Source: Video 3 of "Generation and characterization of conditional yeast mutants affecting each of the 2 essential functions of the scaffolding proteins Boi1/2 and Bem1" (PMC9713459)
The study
The authors tag the related scaffolding proteins Boi1 and Boi2 in budding yeast (Saccharomyces cerevisiae), follow where they are and how they behave in living cells, and make conditional mutants to examine their functions and those of their partner Bem1.

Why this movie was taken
It is part of the basic description of the two proteins. Live haploid cells, otherwise wild type, carry Boi1 tagged with mNeonGreen and Boi2 tagged with mScarlet, imaged by spinning disk confocal. Three panels: two single channels in grey (left and middle) and their merge (right), where the left channel is green and the middle one magenta. The panels are not labelled; green is presumably Boi1-mNeonGreen and magenta Boi2-mScarlet. Ten frames, about 3 s apart by the printed clock (0 to 27 s). Scale bar 10 µm. Whether each frame is a single plane or a projection is not stated for the movie.

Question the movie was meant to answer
Where in the cell is each of the two proteins found, and how do their positions compare over time?

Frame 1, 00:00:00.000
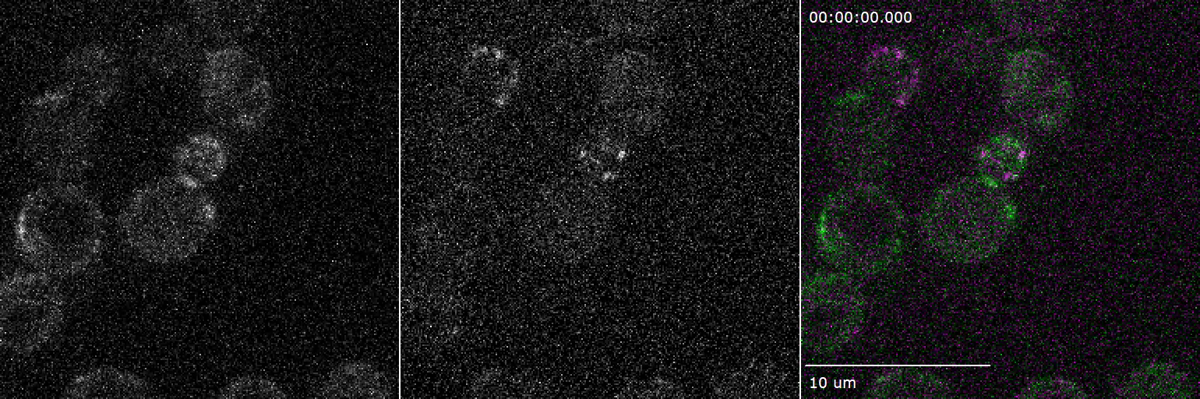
Budding yeast grows by delivering secretory vesicles to one patch of plasma membrane, chosen by the GTPase Cdc42. Boi1 and Boi2 are related scaffolds at that patch. In other work, their PH domains bind membrane lipids and Cdc42, and they also bind Bem1 and the exocyst, linking polarity to vesicle fusion. The pair shares an essential role, so this movie asks whether the two proteins occupy the same cortex over 27 s.

The cells are at different stages of growth. Boi1 (presumably the mNeonGreen signal) is partly cytoplasmic and partly at the cortex. It forms a crescent along one side of a large round cell, patches on a small bud or daughter, and a spot where that cell meets its larger mother. The mother carries another Boi1 patch about 2 µm from this junction, possibly a new polarity site beside the old neck, as haploid axial budding would predict. A fourth Boi1 domain caps another larger cell near its contact with a second small cell.

Boi2 (presumably mScarlet) is weaker and more punctate, with a few clusters around the edge of the small daughter and along the cortex of the second small cell, where Boi1 is faint. The two scaffolds therefore share small cells but do not coincide everywhere. The signal is so noisy that a missing partner may simply be undetected, and one frame cannot show whether these clusters persist.

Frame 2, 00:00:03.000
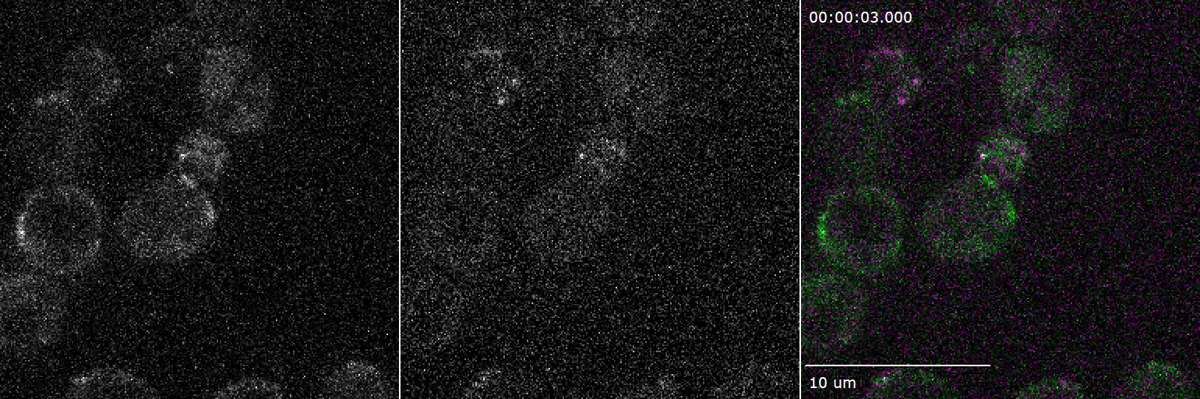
Boi1's larger cortical domains outlast this 3 s step, while the small clusters change. The crescent on the large round cell, the spot at the mother–daughter junction, the mother's patch beside it and the cap on the other larger cell all stay in place, so these are real membrane domains rather than noise. Individual Boi1 molecules may still exchange with the cytoplasm, which this movie cannot show.

In the small daughter, Boi1 gathers into a focus on one side of the cortex, where a Boi2 cluster was already sitting, giving the clearest overlap so far. Boi2's clusters at the edge opposite this site and at the base facing the mother dim without vanishing. Scaffolds binding and leaving the membrane could cause this, but so could movement out of focus. In other work, a vesicle stays tethered for about 4.5 s and Boi2 patches last a median of 16.5 s (PMC9671497), so one patch may serve several vesicles; none is labelled here.

Boi2 also persists as spots along the other small cell's edge, where Boi1 remains weak. On a large cell only partly in view, a Boi2 cluster shows over a Boi1 arc, so Boi2 may not be confined to small cells. The junction and mother patches show no clear Boi2, so the overlap is partial.

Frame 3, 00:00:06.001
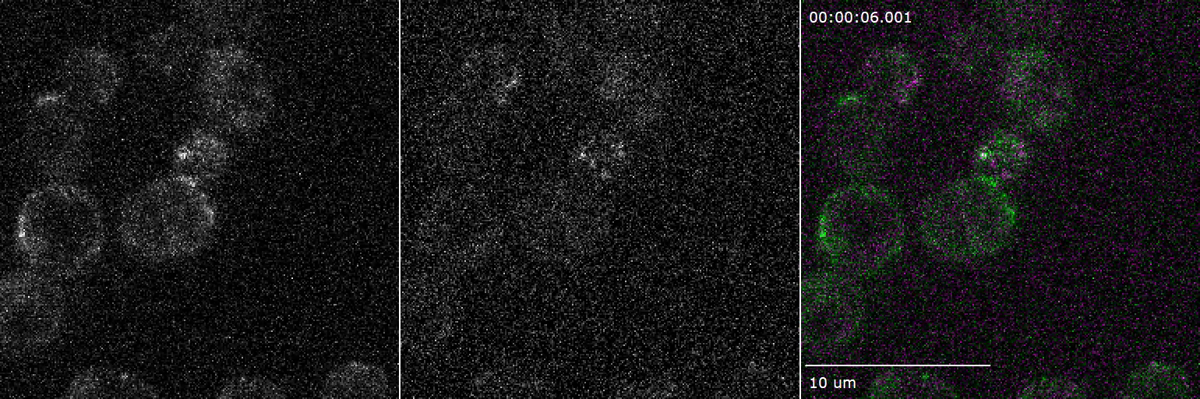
Boi1 and Boi2 appear to keep a shared site on the small daughter's outer cortex, off to one side of the junction. Boi1 brightens there by about a quarter, and a Boi2 cluster stays at the same spot for a second interval. That persistence makes a joint scaffold site more likely than a chance overlap of noise, though it does not show that the two proteins bind each other.

Boi2 clusters also stand out at the far edge, now as two adjacent spots, and near the base facing the mother. Another spot appears about 0.7 µm inward of the shared focus. A second Boi1 focus, just inside the edge facing away from the mother, has little Boi2, so the daughter holds Boi1 at more than one place.

In the other small cell, Boi2 stays along one flank while its arc at the top fades. The adjoining larger cell's Boi1 cap holds its place near their contact with a slightly brighter centre and no detectable Boi2, perhaps a polarity site of its own. The crescent and junction domains of Boi1 hold, so clusters fluctuate within more stable domains.

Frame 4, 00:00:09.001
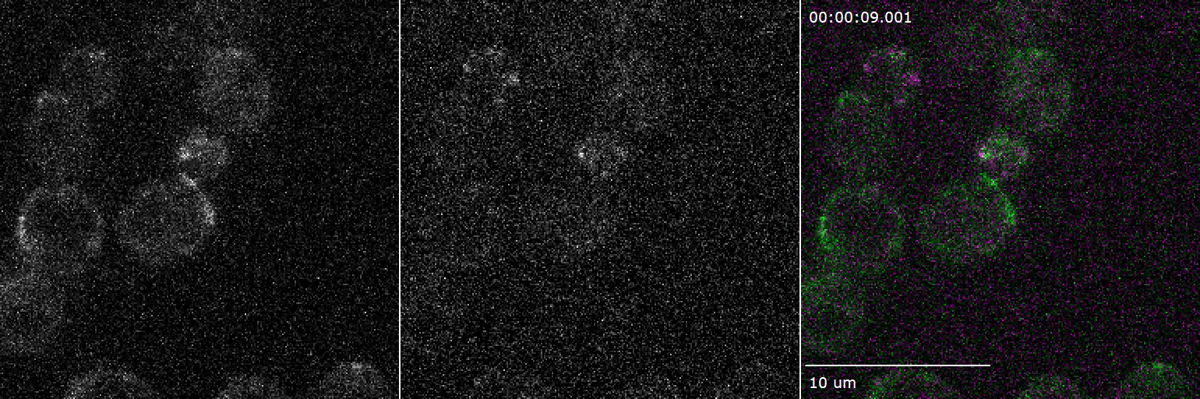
The small daughter keeps its shared scaffold site for a third interval, while the clusters around it fluctuate. Boi2 stays concentrated there, and only one spot of the pair at the far edge remains; its clusters near the base and beside the site are slightly dimmer. Boi1's compact focus also weakens a little, leaving a broader patch along that side. The site outlasts the roughly 4.5 s that one vesicle stays tethered in other work (PMC9671497), which fits a membrane domain that retains scaffolds while its local density varies, probably through exchange with the cytoplasm.

In the other small cell, Boi2 holds its flank cluster, appears more strongly on the opposite flank and returns at the top. Two faint Boi1 foci now lie along that same top arc, the first sign that the scaffolds share a site in this cell. Noise is large enough that this needs to persist to count.

Boi1's cap in the adjoining larger cell stays close to its level at the start, so a separate polarity site there remains possible. Boi1's crescent, junction spot and mother patch persist without clear Boi2, so the overlap remains partial within the limits of the weak Boi2 signal.

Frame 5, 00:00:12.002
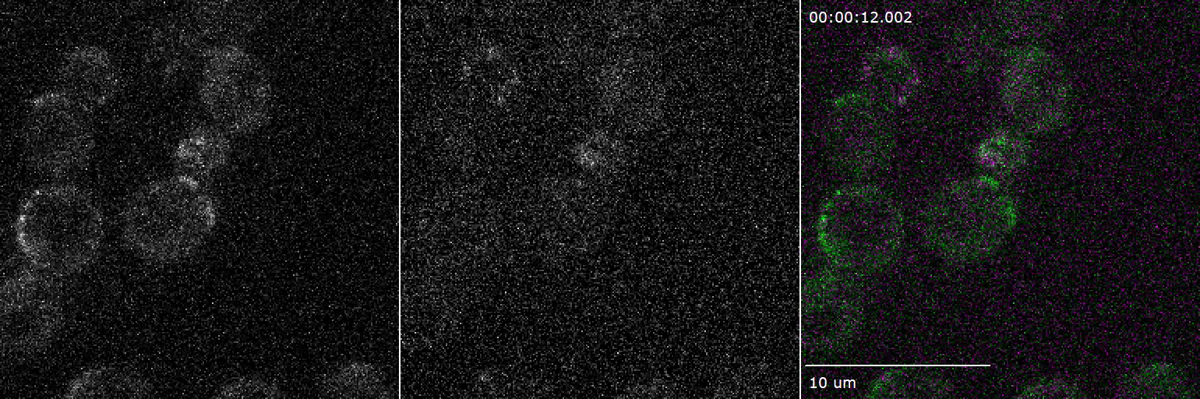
The small daughter loses most of its Boi2 clusters, leaving Boi2 mainly on the side of the shared site. The far-edge and base clusters, present since the start, are no longer distinguishable. At the shared site Boi2 changes from a compact focus to a broader cluster reaching roughly half a micrometre inward, taking in the spot already seen beside it. Boi1's brightest point is now just inside the edge facing away from the mother, where a focus was already present, and a curved band joins it to the shared side. Both proteins still occupy that side without matching in detail. Scaffolds may be redistributing within the polarity domain, or the cell may have tilted or shifted in focus. Internalisation is possible, but nothing here identifies it.

In the other small cell, Boi2 is still detectable at about the same four places around the edge. The brightest flank spot dims while those at the top and lower flank stand out more, so this looks like fluctuating occupancy at lasting sites rather than clusters travelling, although noise contributes.

Boi1's crescent and mother patch persist, again without clear Boi2, and its junction signal remains on the mother's side.

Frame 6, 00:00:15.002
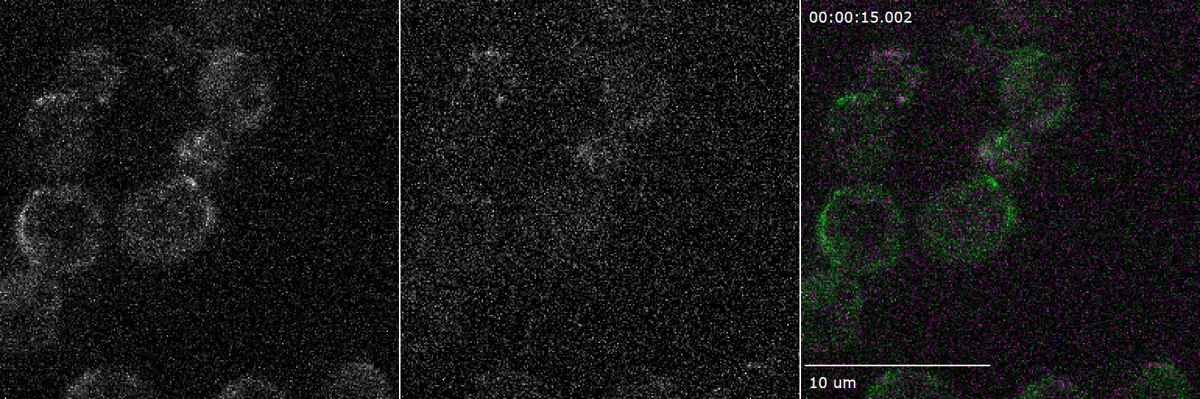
The small daughter still holds both scaffolds on the same side, but Boi2 there is at lower density. Boi2's cluster thins where it was without moving further inward, which gives no support to the internalisation I raised at 12 s. Boi1 keeps its focus just inside the edge facing away from the mother and a weaker patch over the thinning Boi2. Weaker scaffold binding, a small focus change or bleaching, which is steadily lowering Boi2 signal in every cell, could each contribute.

In the other small cell, Boi2 remains at the top and as a compact spot on the lower flank, while both other flanks fade. Faint Boi1 accompanies both remaining sites, most clearly the lower one, so this cell may share sites too, with Boi1 close to the detection limit.

The adjoining larger cell's Boi1 cap strengthens at its outer end to its highest level so far, which suggests recruitment to a possible polarity site there. On the mother, the junction signal holds steady while the nearby patch weakens somewhat. The other cell's crescent persists, and none of these domains shows clear Boi2.

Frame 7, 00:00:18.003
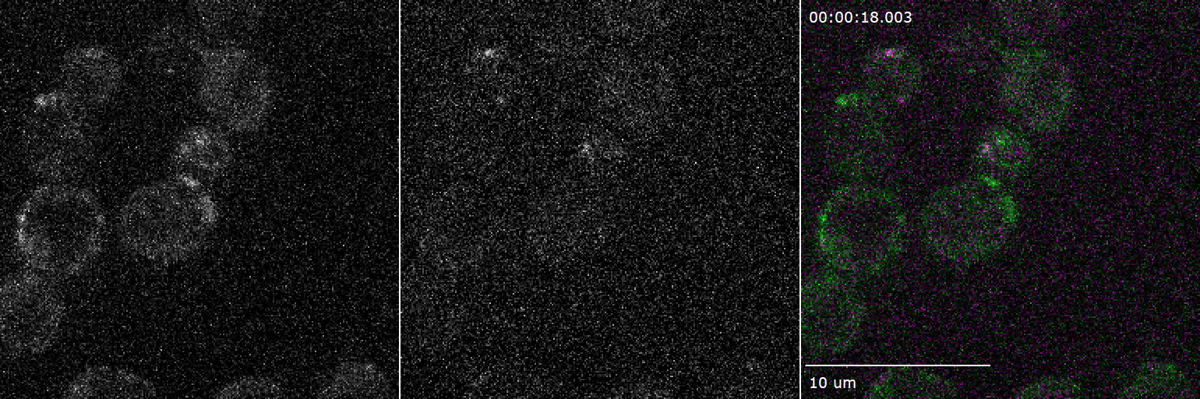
Boi2 gathers again into compact foci in both small cells, so its spreading and thinning were reversible, and bleaching alone cannot explain the dimming at 15 s. In the small daughter, Boi2 tightens at the edge about 0.4 µm along from the earlier shared focus, and a weaker Boi1 spot lies with it. Boi1's brightest patch remains about 0.8 µm away, just inside the edge facing away from the mother, where it has been since 6 s. The scaffolds therefore share this region but can peak at different points within it, probably because each binds and leaves the membrane separately.

In the other small cell, Boi2 concentrates at the top, where a brightening Boi1 arc overlaps it, strengthening the case for a shared site there. The lower-flank Boi2 spot fades slightly but stays in place, and its faint Boi1 partner is no longer clear. Sharpening in both cells at once could also reflect a slight focus shift.

The adjoining larger cell's Boi1 cap condenses further into a bright focus, supporting a polarity site. Boi1's junction signal is unchanged, its mother patch recovers, and the crescent persists, all without clear Boi2.

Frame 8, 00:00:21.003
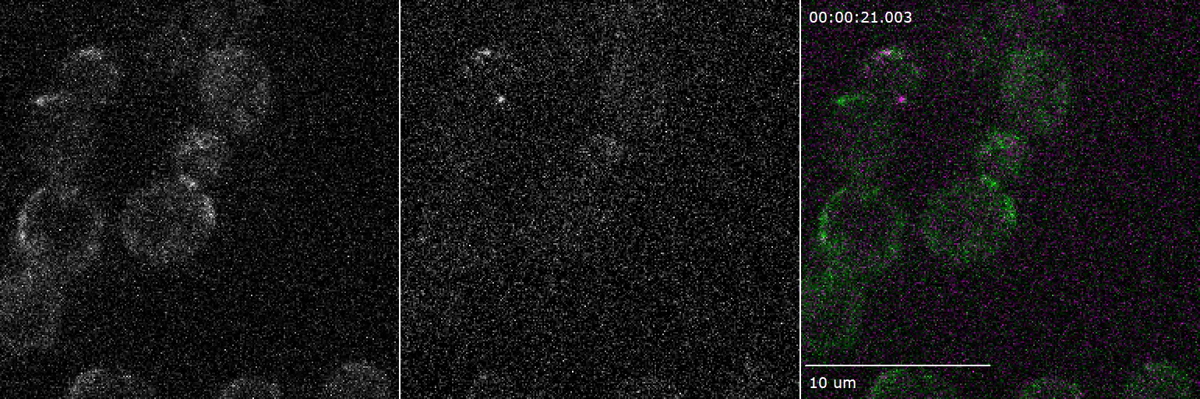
Boi2 occupancy now shifts in opposite directions in the two small cells, so bleaching or a uniform focus change cannot explain all of it. In the small daughter, the outer-edge Boi2 focus fades into weak, diffuse signal, ending about 18 s of Boi2 concentration on that side. Boi1 dims modestly there but keeps its focus just inside the edge facing away from the mother, so the two scaffolds do not leave together, although the daughter could have tilted or drifted slightly out of focus.

In the other small cell, the lower-flank Boi2 spot nearly doubles in brightness without moving, which fits renewed recruitment to a lasting site. Boi1 there stays near the detection limit, so Boi2 can probably concentrate without a matching rise in Boi1. At the top of the same cell, Boi2 spreads into a short arc that still overlaps Boi1, which is now brighter.

Boi1's cap in the adjoining larger cell keeps its place and length. A Boi2 spot stands out on the large round cell's Boi1 crescent, so that domain may carry Boi2 too, just above the noise. The junction and mother domains hold without clear Boi2.

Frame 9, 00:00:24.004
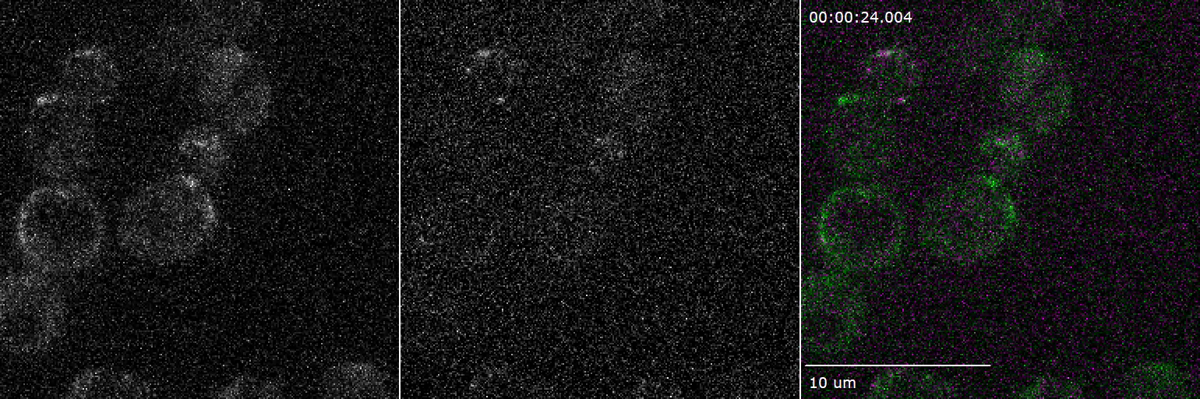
Boi2 gathers again in the small daughter, now beside the Boi1 focus just inside the edge facing away from the mother. Boi1 held that focus through the dimming at 21 s and now draws into a short arc. A second Boi2 spot, about as bright, returns at the far edge where a cluster sat early on. Boi1 fades on the side of the earlier shared site, so the daughter's scaffold overlap has moved along the cortex toward a lasting Boi1 focus. A slight tilt or focus change could contribute.

In the other small cell, Boi2's lower-flank focus drops back to about its level before the burst at 21 s, without moving, as if scaffolds left a lasting site. The flank opposite brightens. A faint Boi1 spot lies beside the lower focus, barely above noise. At the top, the overlapping arcs hold.

Boi1's cap in the adjoining larger cell stays bright and in place. The large round cell's Boi1 crescent evens out as its brightest points dim, perhaps from a focus shift, while the Boi2 spot on it persists at the same place, making a real Boi2 site there more likely. Boi1's junction and mother domains persist, still without clear Boi2.

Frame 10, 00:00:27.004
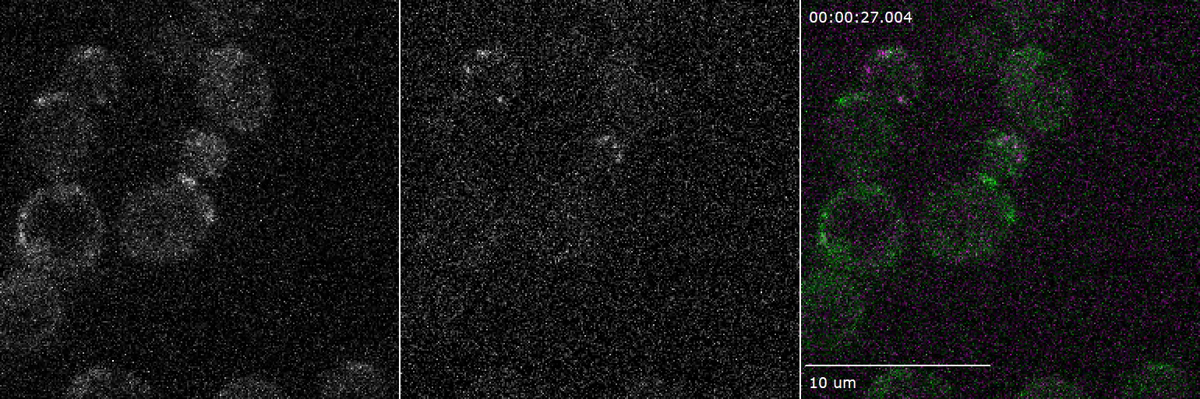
Boi2 strengthens in both small cells despite the bleaching of its tag, so scaffold is probably still being recruited there. In the daughter, it forms three clusters along the outer and far edges, its clearest pattern since 18 s. Boi1's arc there loosens, but a focus remains just inside the outer edge next to one of the Boi2 clusters. In the other small cell, Boi2 reaches its highest level yet on the flank opposite its lower spot, without clear Boi1, while the scaffolds still overlap at the top.

Among the large cells, the mother's Boi1 patch shrinks from a band to a compact focus within its former extent, while the junction signal keeps its short bar shape. The round cell's crescent still shows two brighter stretches, and the Boi2 spot there has faded into noise.

Over 27 s, then, Boi1 marks large, stable domains in most cells. Boi2 forms fluctuating clusters mainly on small cells, with partial overlap and weaker signal on at least one Boi1 crescent. Boi2 dims by about 40% in the large cells, where Boi1 loses only about 5%, so Boi2's absence elsewhere is unproven. Boi1 falls by about a fifth in the daughter alone, so that cell either lost scaffold or shifted in focus.

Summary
Yeast directs growth by concentrating polarity proteins and vesicle-tethering machinery on limited areas of plasma membrane. In other work, Boi1 and Boi2 connect Cdc42 and Bem1 to the exocyst there. This movie shows where the scaffolds sit, but not growth, vesicle fusion or binding partners.

Boi1 (presumed identity) remained partly cytoplasmic and held lasting cortical domains from 0 to 27 s: a crescent on a large round cell, a signal at a mother–daughter junction, a patch on that mother, and a cap on another larger cell that brightened around 15–18 s. The small daughter also kept a Boi1 focus just inside its outer edge, clear from 6 s onward.

Boi2 was brightest as clusters on two small cells. In the daughter, both scaffolds shared a site on one side from 3 s. Boi2 refocused about 0.4 µm along the edge at 18 s, faded by 21 s, and regathered beside the lasting Boi1 focus at 24–27 s. In the other small cell, a lower-flank Boi2 spot stayed in place throughout and flared at 21 s. Boi2 signal in the large cells fell by about 40%, probably by bleaching, while Boi1 there lost only about 5%. Bleaching cannot explain the flares. Exchange with cytoplasm probably contributes, but noise and focus shifts could mimic many changes.

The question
The movie answers this partly. Boi1 is found in the cytoplasm and in cortical crescents, patches and caps, including a junction. Boi2 is found mainly as cortical clusters on small cells, with weak cytoplasmic signal in large ones. The two overlap in places, most convincingly on one side of the daughter at 3–9 s and at the top of the other small cell from 18 s, with a first sign at 9 s. Their peaks can separate, as in the daughter at 18 s and at the other cell's lower flank at 21 s. Averaged over the movie, Boi2 is also weakly enriched along the round cell's Boi1 crescent, about 1.8 times the rest of that rim, and along the Boi1 arc of a large cell partly in view. The junction and the mother's patch show no Boi2 above that cell's background. Because these are among the brightest Boi1 domains, the overlap elsewhere is unlikely to be Boi1 light leaking into the Boi2 channel. The panels are unlabelled, few cells are visible, and overlap at this resolution does not show binding.

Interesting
First, Boi2 joins Boi1 on small cells and weakly on crescents, but not detectably at the junction or the mother's patch. The scaffolds may differ by type of domain or cell-cycle stage, or Boi2 may be too dim there. Confidence is moderate for the crescent and low for the cause; swap the tags, use a brighter Boi2 label and stage cells with septin and nuclear markers.

Second, Boi2 brightens and fades repeatedly at fixed places, notably the other small cell's top and lower flank. In other work, Boi2 patches last a median of 16.5 s, longer than the roughly 4.5 s tethering of one vesicle, and many vesicles tether at them (PMC9671497). These could therefore be reusable docking sites. Confidence is moderate for recurrence but low for cause; use TIRF or rapid three-dimensional imaging with Sec4 or exocyst markers, plus photobleaching.

Third, Boi1 keeps two separate domains on one mother, at the daughter junction and about 2 µm away. Haploids set a new polarity site next to the division site after separation (PMC3582507), so the second could be that site while the first marks the old neck. This would not fit if the daughter is still a growing bud. Confidence is high that both persist but low about their roles; follow cells until budding with septin and active-Cdc42 markers, and test whether a *bud3* mutation moves the second site. Boi1 also binds the Cdc42 regulator Nba1 (PMC7409549), so ask whether losing Nba1 removes the junction signal.

